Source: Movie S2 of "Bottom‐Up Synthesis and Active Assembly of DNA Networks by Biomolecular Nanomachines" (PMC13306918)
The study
A cell-free system of purified components. Microtubules carry covalently attached DNA primers on circular templates; Φ29 DNA polymerase lengthens this DNA by rolling circle amplification in a tube beforehand. The microtubules are then put into a flow cell coated with kinesin, a motor that uses ATP to propel microtubules. The authors ask how motor activity affects the DNA.

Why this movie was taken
To look at individual DNA-tethered microtubules and their DNA at close range, as part of working out the mechanism. Microtubules are red and DNA is green, shown as one merged panel of a confocal time series. ATP is present. Images were captured every 3.0 s and are played at 7 frames per second; a title card comes first. About 119 distinct frames suggest roughly 6 min. No clock or scale bar is visible in the frames seen, and the tubulin concentration and amplification time used for this movie are not stated.

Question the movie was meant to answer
What, if anything, happens to the position and shape of the DNA and of the microtubules over time on the kinesin surface with ATP?

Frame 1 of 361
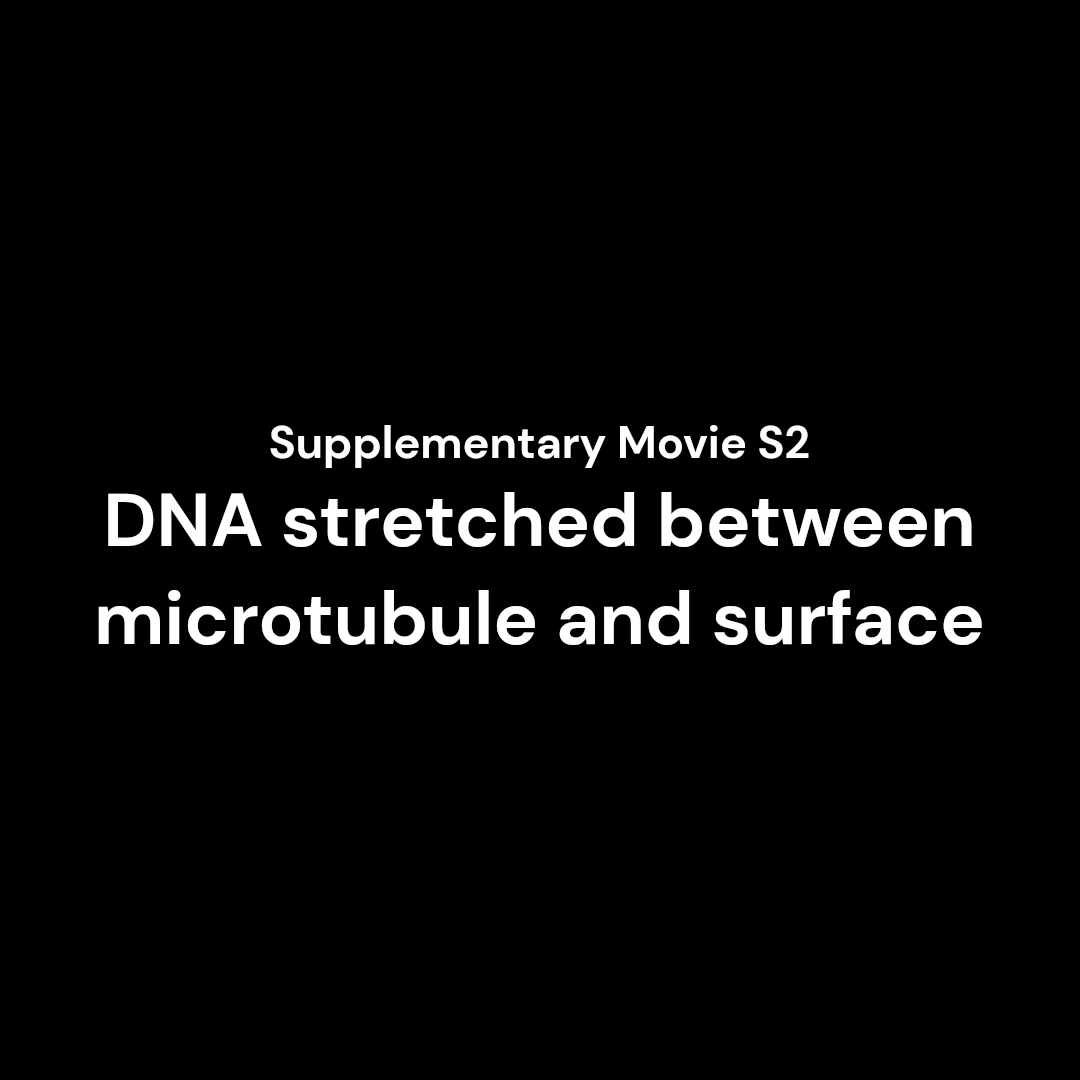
This purified system couples two machines: a polymerase that makes DNA and a motor that moves its carrier. Each microtubule, a stiff tubulin polymer, carries covalently attached primers. In the tube, Φ29 polymerase extended these around circular templates, displacing the strand ahead of it, so each product should be a long, repetitive, largely single-stranded DNA still tethered to its microtubule. Such a flexible polymer normally relaxes into a compact coil, because thermal motion favours disorder over extension.

In gliding assays generally, surface-bound kinesins step toward the microtubule plus end using ATP, so the filament slides with its minus end leading. DNA held only by the microtubule should ride along as a coil, slightly deformed by drag. DNA that also sticks to the surface, or to another filament, would instead be pulled out between its two attachments, and its tension could slow, bend or stall the microtubule, or break a bond. The test is whether one DNA end stays put while the other travels with the filament.

The opening frame is only a title card, naming DNA "stretched between microtubule and surface". That is the authors' reading; no microtubule or DNA is visible yet, so their starting state and any motion remain unknown.

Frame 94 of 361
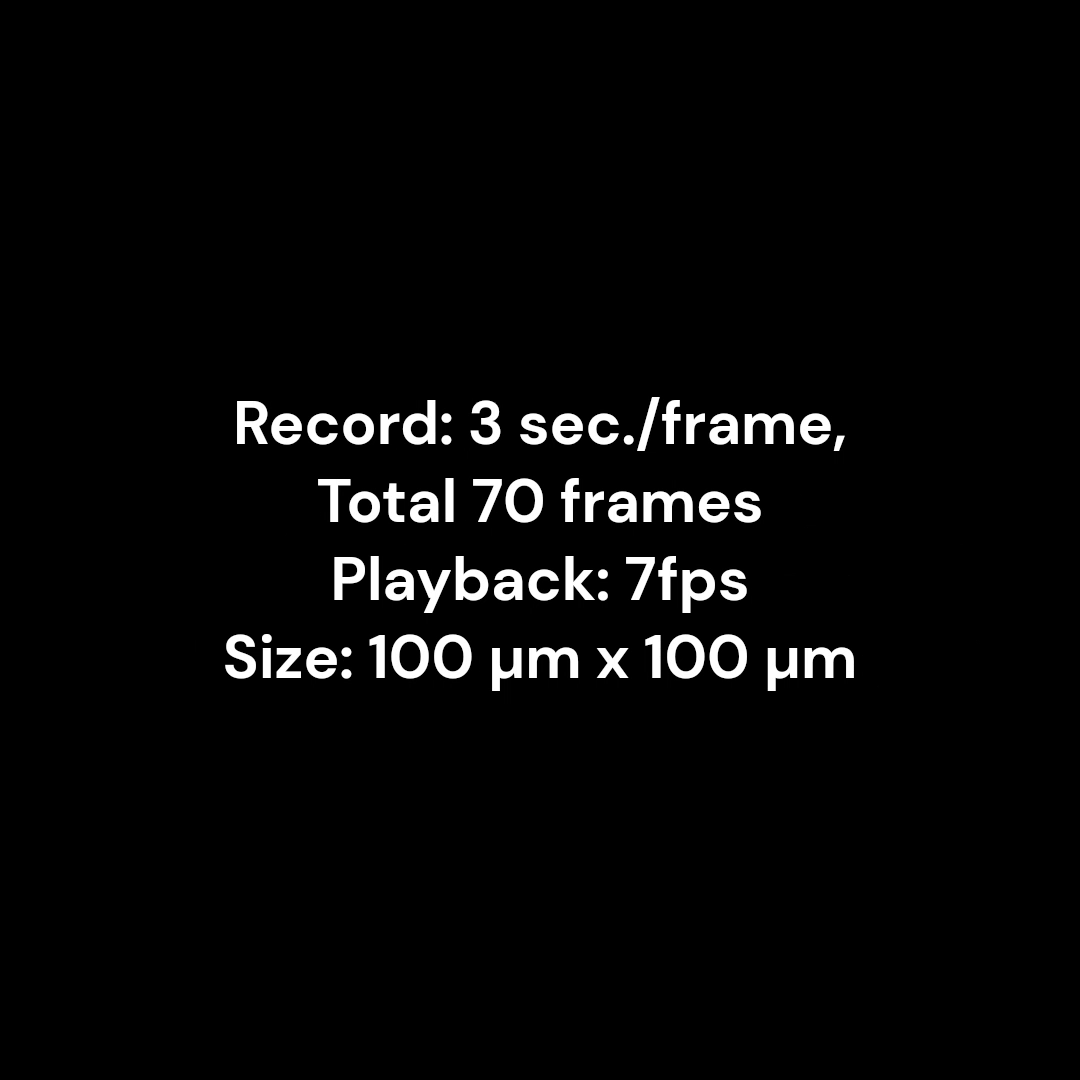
The microtubules and DNA are still unseen, because this is a second text card, so nothing can yet be said about what the system does. The card does set its scales: 70 images at 3 s each give about 3.5 min of motor activity, not the roughly 6 min estimated in the background, across a field 100 µm wide.

In other assays with ample ATP, kinesin-1 drives microtubules at roughly 0.5 to 1 µm/s. A freely gliding filament would then advance about 1.5 to 3 µm between images and could cross the field. Slower travel could mean limited ATP or DNA resisting the motors.

A released DNA coil usually recoils within seconds or less. DNA that stays drawn out over several images would therefore probably be under sustained tension or stuck along the surface; recoil after detachment would help separate these.

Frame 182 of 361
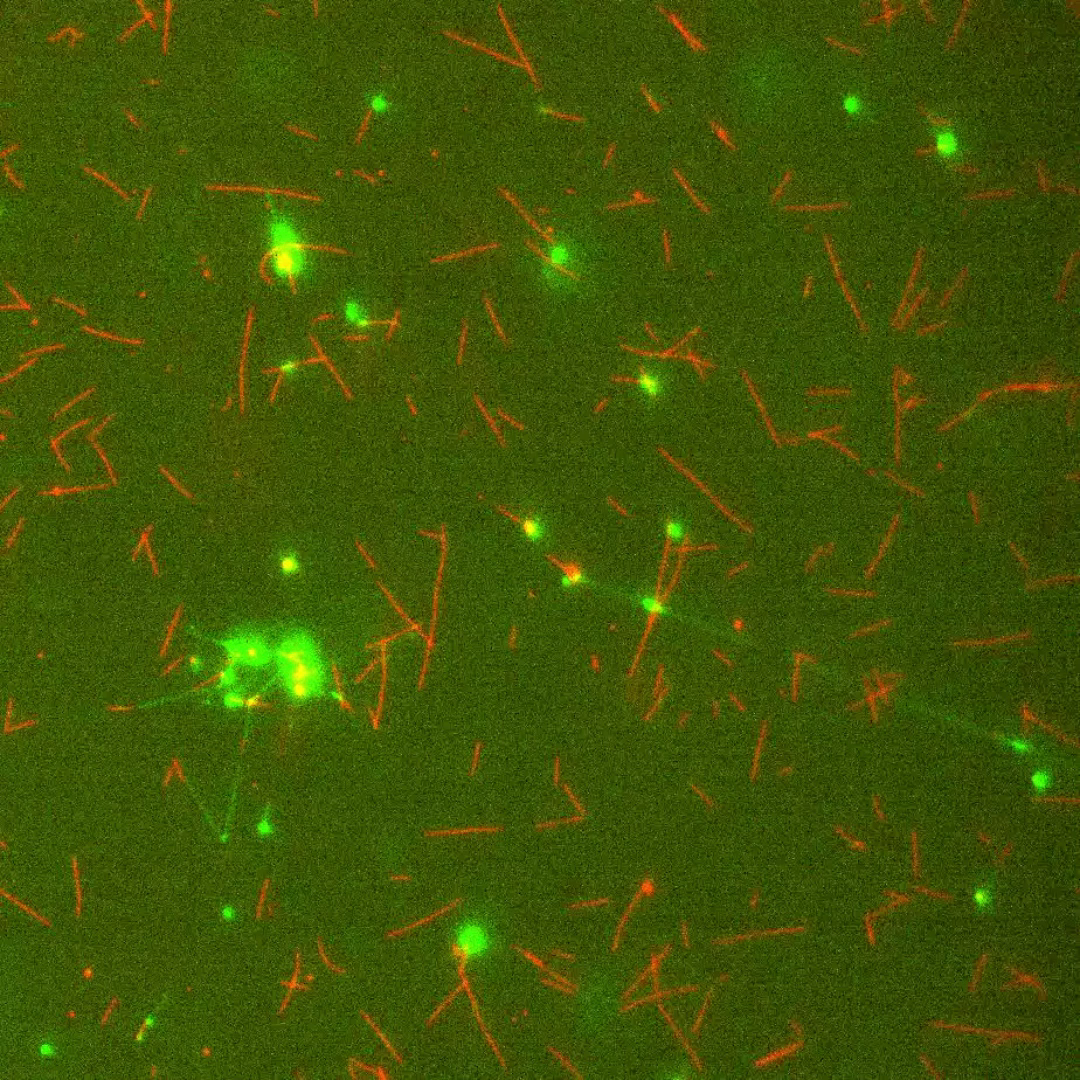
Some of the DNA is now extended far beyond a relaxed coil, while most remains compact. Bright DNA globules sit on or near microtubules, often at an end or where filaments meet, and a large DNA-rich cluster holds several microtubules. Many microtubules carry no detectable DNA.

From a microtubule-associated globule near the centre, a faint, nearly straight DNA thread runs through a second globule to a third, about 44 µm away. Reaching that far would take roughly 70,000 nucleotides of fully extended single strand, or several molecules joined. Other threads leave the cluster, one reaching a microtubule and another a DNA spot from which a second thread runs to a microtubule pair. That sharp corner suggests a surface anchor, as the title claims.

Threads point in different directions, which argues against one flow having combed them during loading. Kinesin pulling probably extended them, but this single view shows no gliding, and DNA stuck along the glass could look similar.

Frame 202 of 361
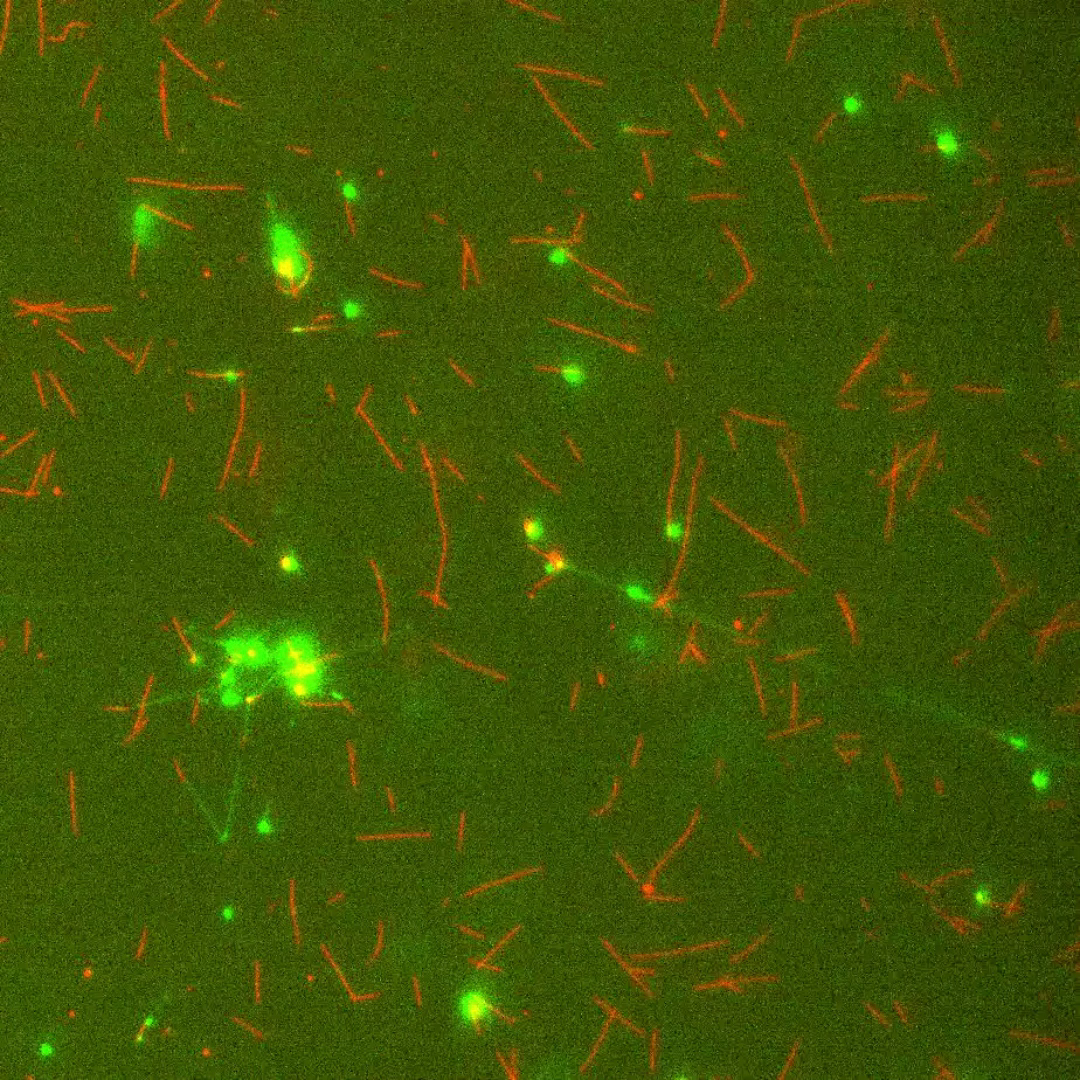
The kinesins are clearly working, and DNA load now separates fast from slow microtubules. Over about 12 s, DNA-free microtubules slide about 7 µm along their own axes, close to 0.6 µm/s. Several compact DNA globules travel nearly as far behind their microtubules, so a loosely held coil barely slows the motors. Other globules and the large cluster stay put while microtubules glide past; these probably stick to the surface, as does the unmoved corner between two threads.

The long thread is different. The microtubule-associated globule at its near end creeps about 2 µm outward and the middle globule moves as far, while the far one shifts only about 0.3 µm. The thread therefore lengthens by about 1.5 µm, which makes DNA simply stuck along the glass less likely. Its carrier moves three to four times slower than free neighbours, probably because DNA tension, or drag from a sticky globule, opposes its kinesins.

At the blunt end of the comet-shaped DNA, a curved microtubule turns clockwise through about half a circle, roughly 2 µm in radius, instead of gliding away. Kinesins push it forward while the anchored DNA mass probably holds part of it, so its straight run becomes an orbit.

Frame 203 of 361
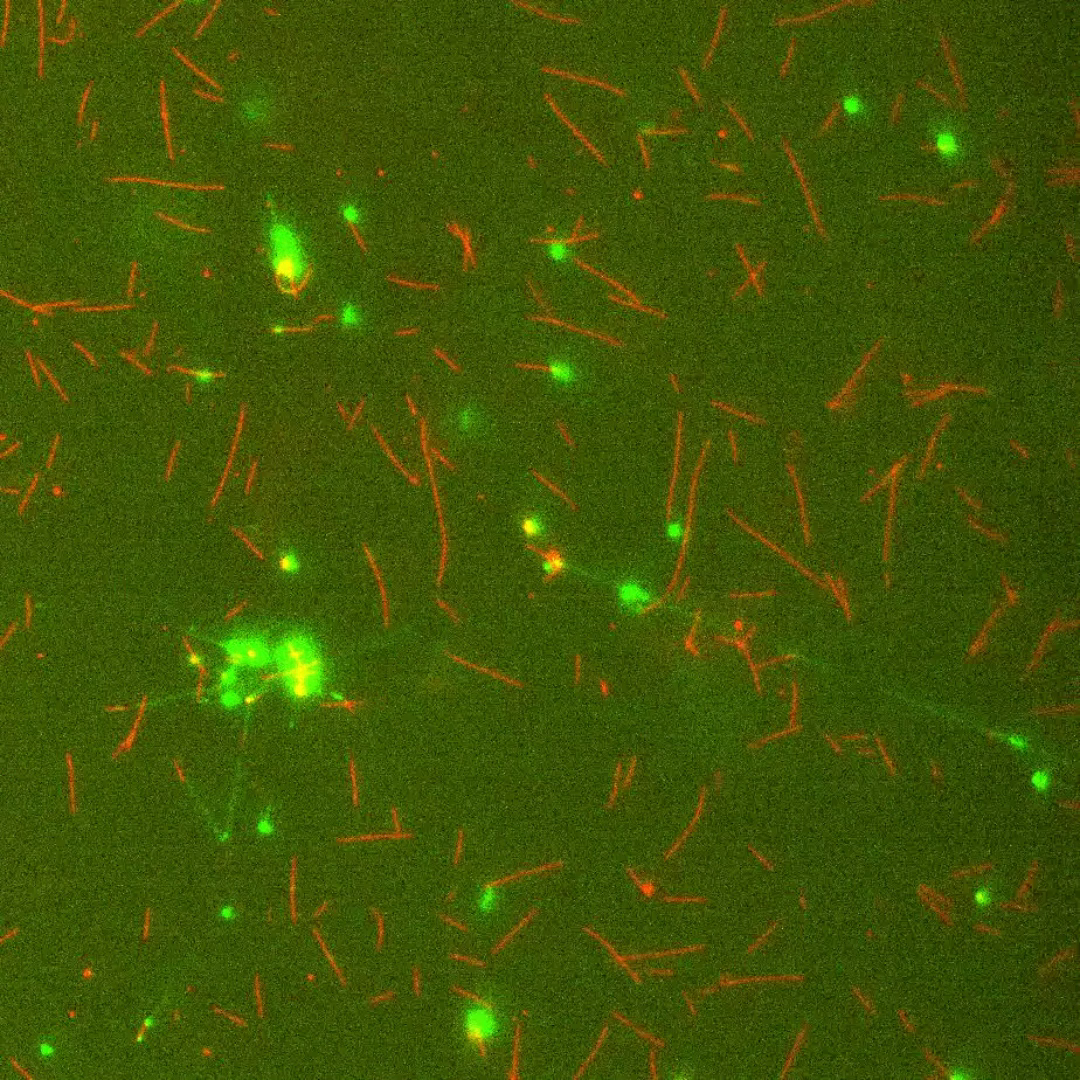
The kinesins keep driving free microtubules at an unchanged pace: those without DNA advance about 1.7 µm, probably in one 3 s interval, or close to 0.6 µm/s. Several DNA-loaded microtubules nearly match this, and even a large globule near the lower edge travels about 1 µm, so attachment, more than DNA size, seems to set the resistance.

The long thread still lengthens, but slowly. Its carrier creeps about 0.4 µm and the middle globule follows by about as much in the same direction, while the far globule shifts only about 0.1 µm. The motors therefore keep loading this DNA at roughly a quarter of the free speed. The middle globule looks rounder, which may be thermal fluctuation or a change of focus.

The comet-shaped DNA holds its place, while the microtubule curled at its blunt end continues clockwise around it.

A diffuse globule beside two microtubules disappears while both glide on, and faint globules appear elsewhere. These probably are free or loosely tethered coils diffusing through the focal plane, not DNA being stretched.

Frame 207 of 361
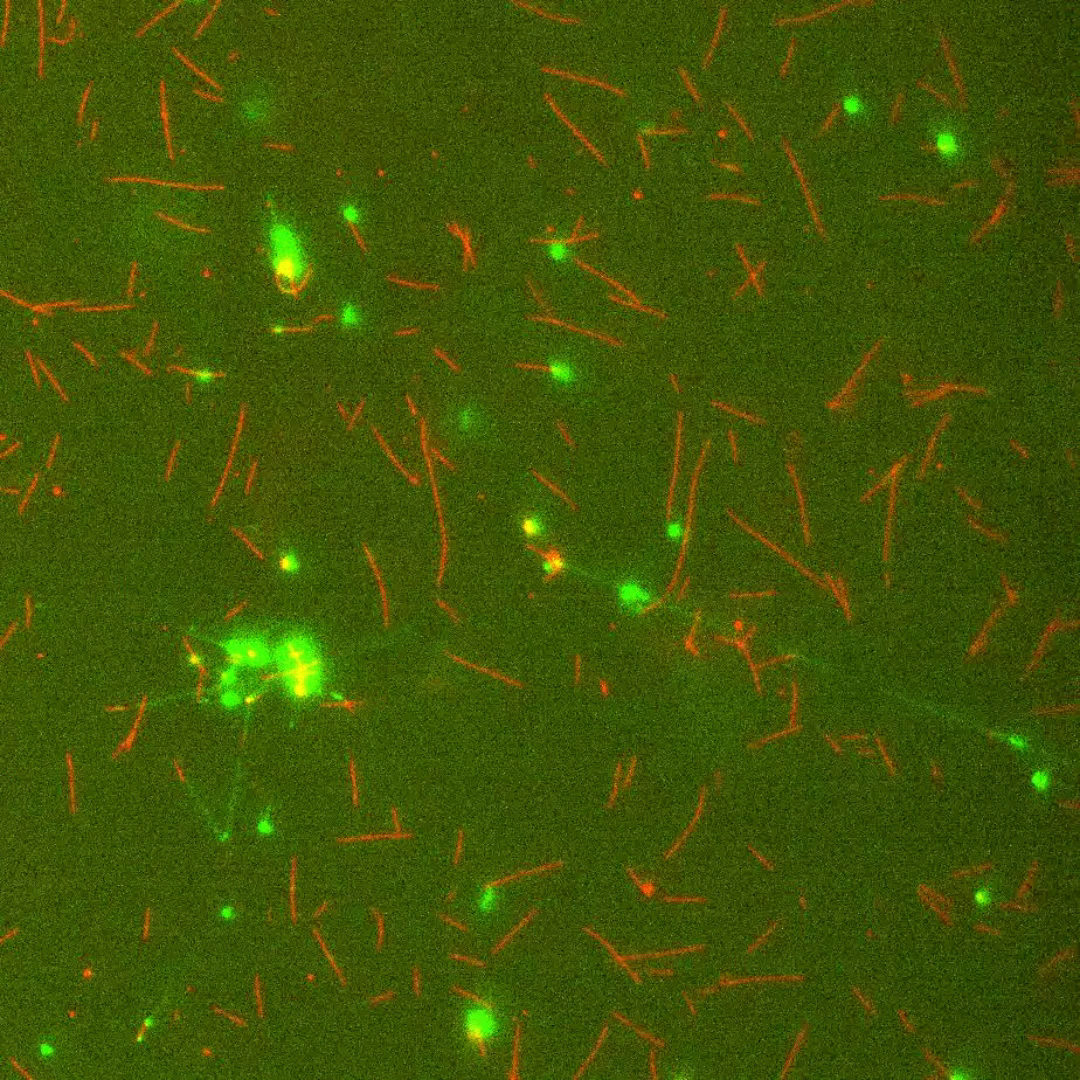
No new biology can be read here, because the movie almost certainly holds one exposure rather than showing the system at a later time. Every microtubule keeps its position, including DNA-free ones that had been sliding about 1.7 µm per image, and even the diffuse, out-of-focus DNA globules stay exactly where they were. A loss of ATP or motor failure could stop gliding, but neither would freeze thermal motion of loose coils.

The unchanged long thread, its globules and the DNA cluster therefore add no evidence for sustained tension, surface anchoring or a stall of the carrier microtubule. That test needs the next image: free microtubules should advance again, while a carrier restrained by its DNA should lag behind them.

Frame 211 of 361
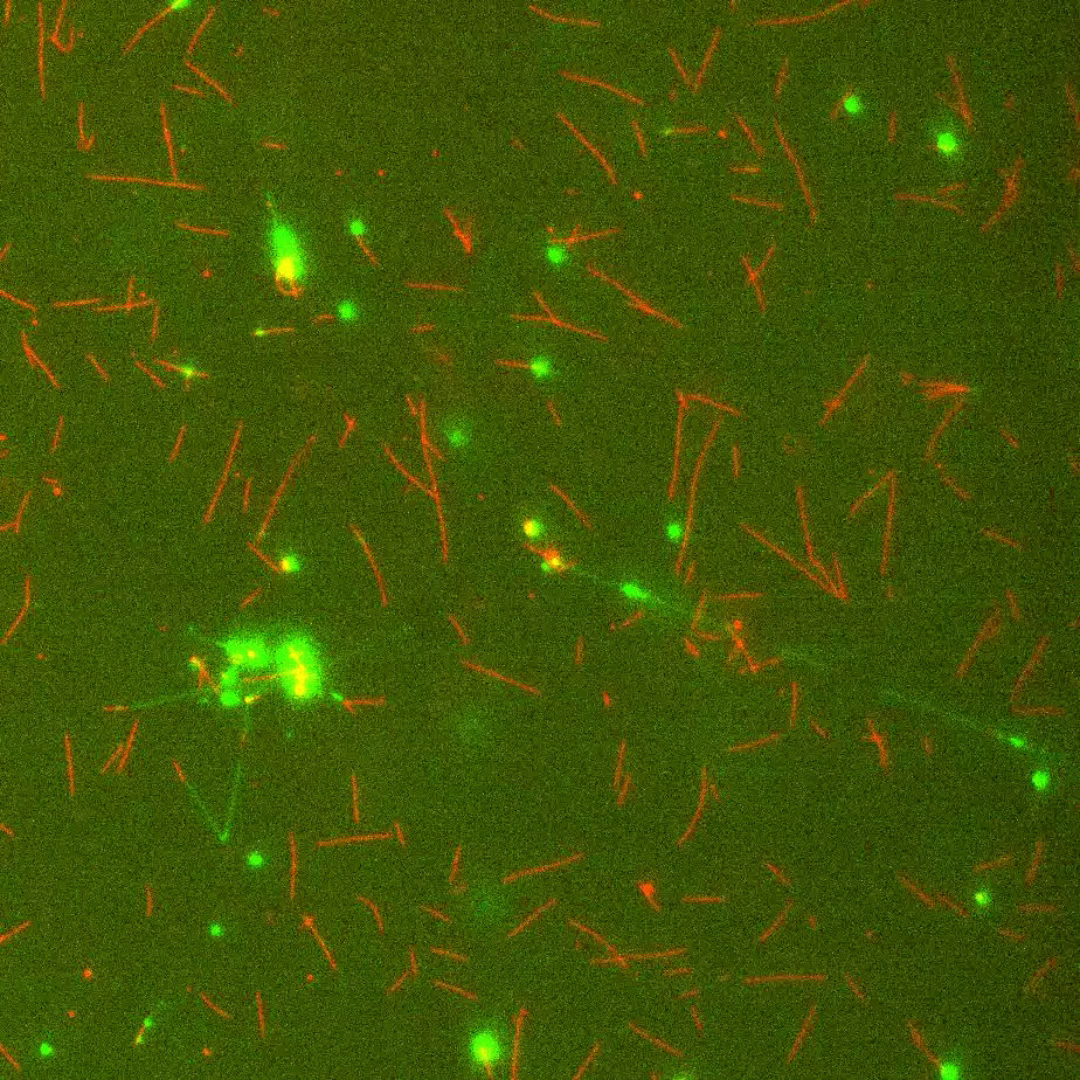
The kinesins are driving free microtubules about 1.8 µm per image again, so the previous freeze was a held exposure and not motor failure. The new event is a sudden slip of DNA below the cluster. A globule whose short tail had pointed toward the cluster jumps about 3.1 µm away from it in one image, probably 3 s, and its tail is gone; a second globule farther from the cluster moves about 2 µm in nearly the same direction. The first jump outruns gliding, no microtubule carries either globule, and other anchored globules stay put.

Both move toward a short DNA-carrying microtubule that has hardly advanced since the first images, although free neighbours glide, and that trails a DNA tail pointing back at them. One stretched thread probably lost a contact near the cluster and recoiled toward its carrier. No thread is visible between the two globules, so that link is a guess.

The long thread's carrier and far globule move by no more than about 0.1 µm, and the microtubules on the cluster's threads and the sharp corner also stay, as expected for filaments restrained by extended or sticky DNA. The microtubule at the comet keeps turning clockwise.

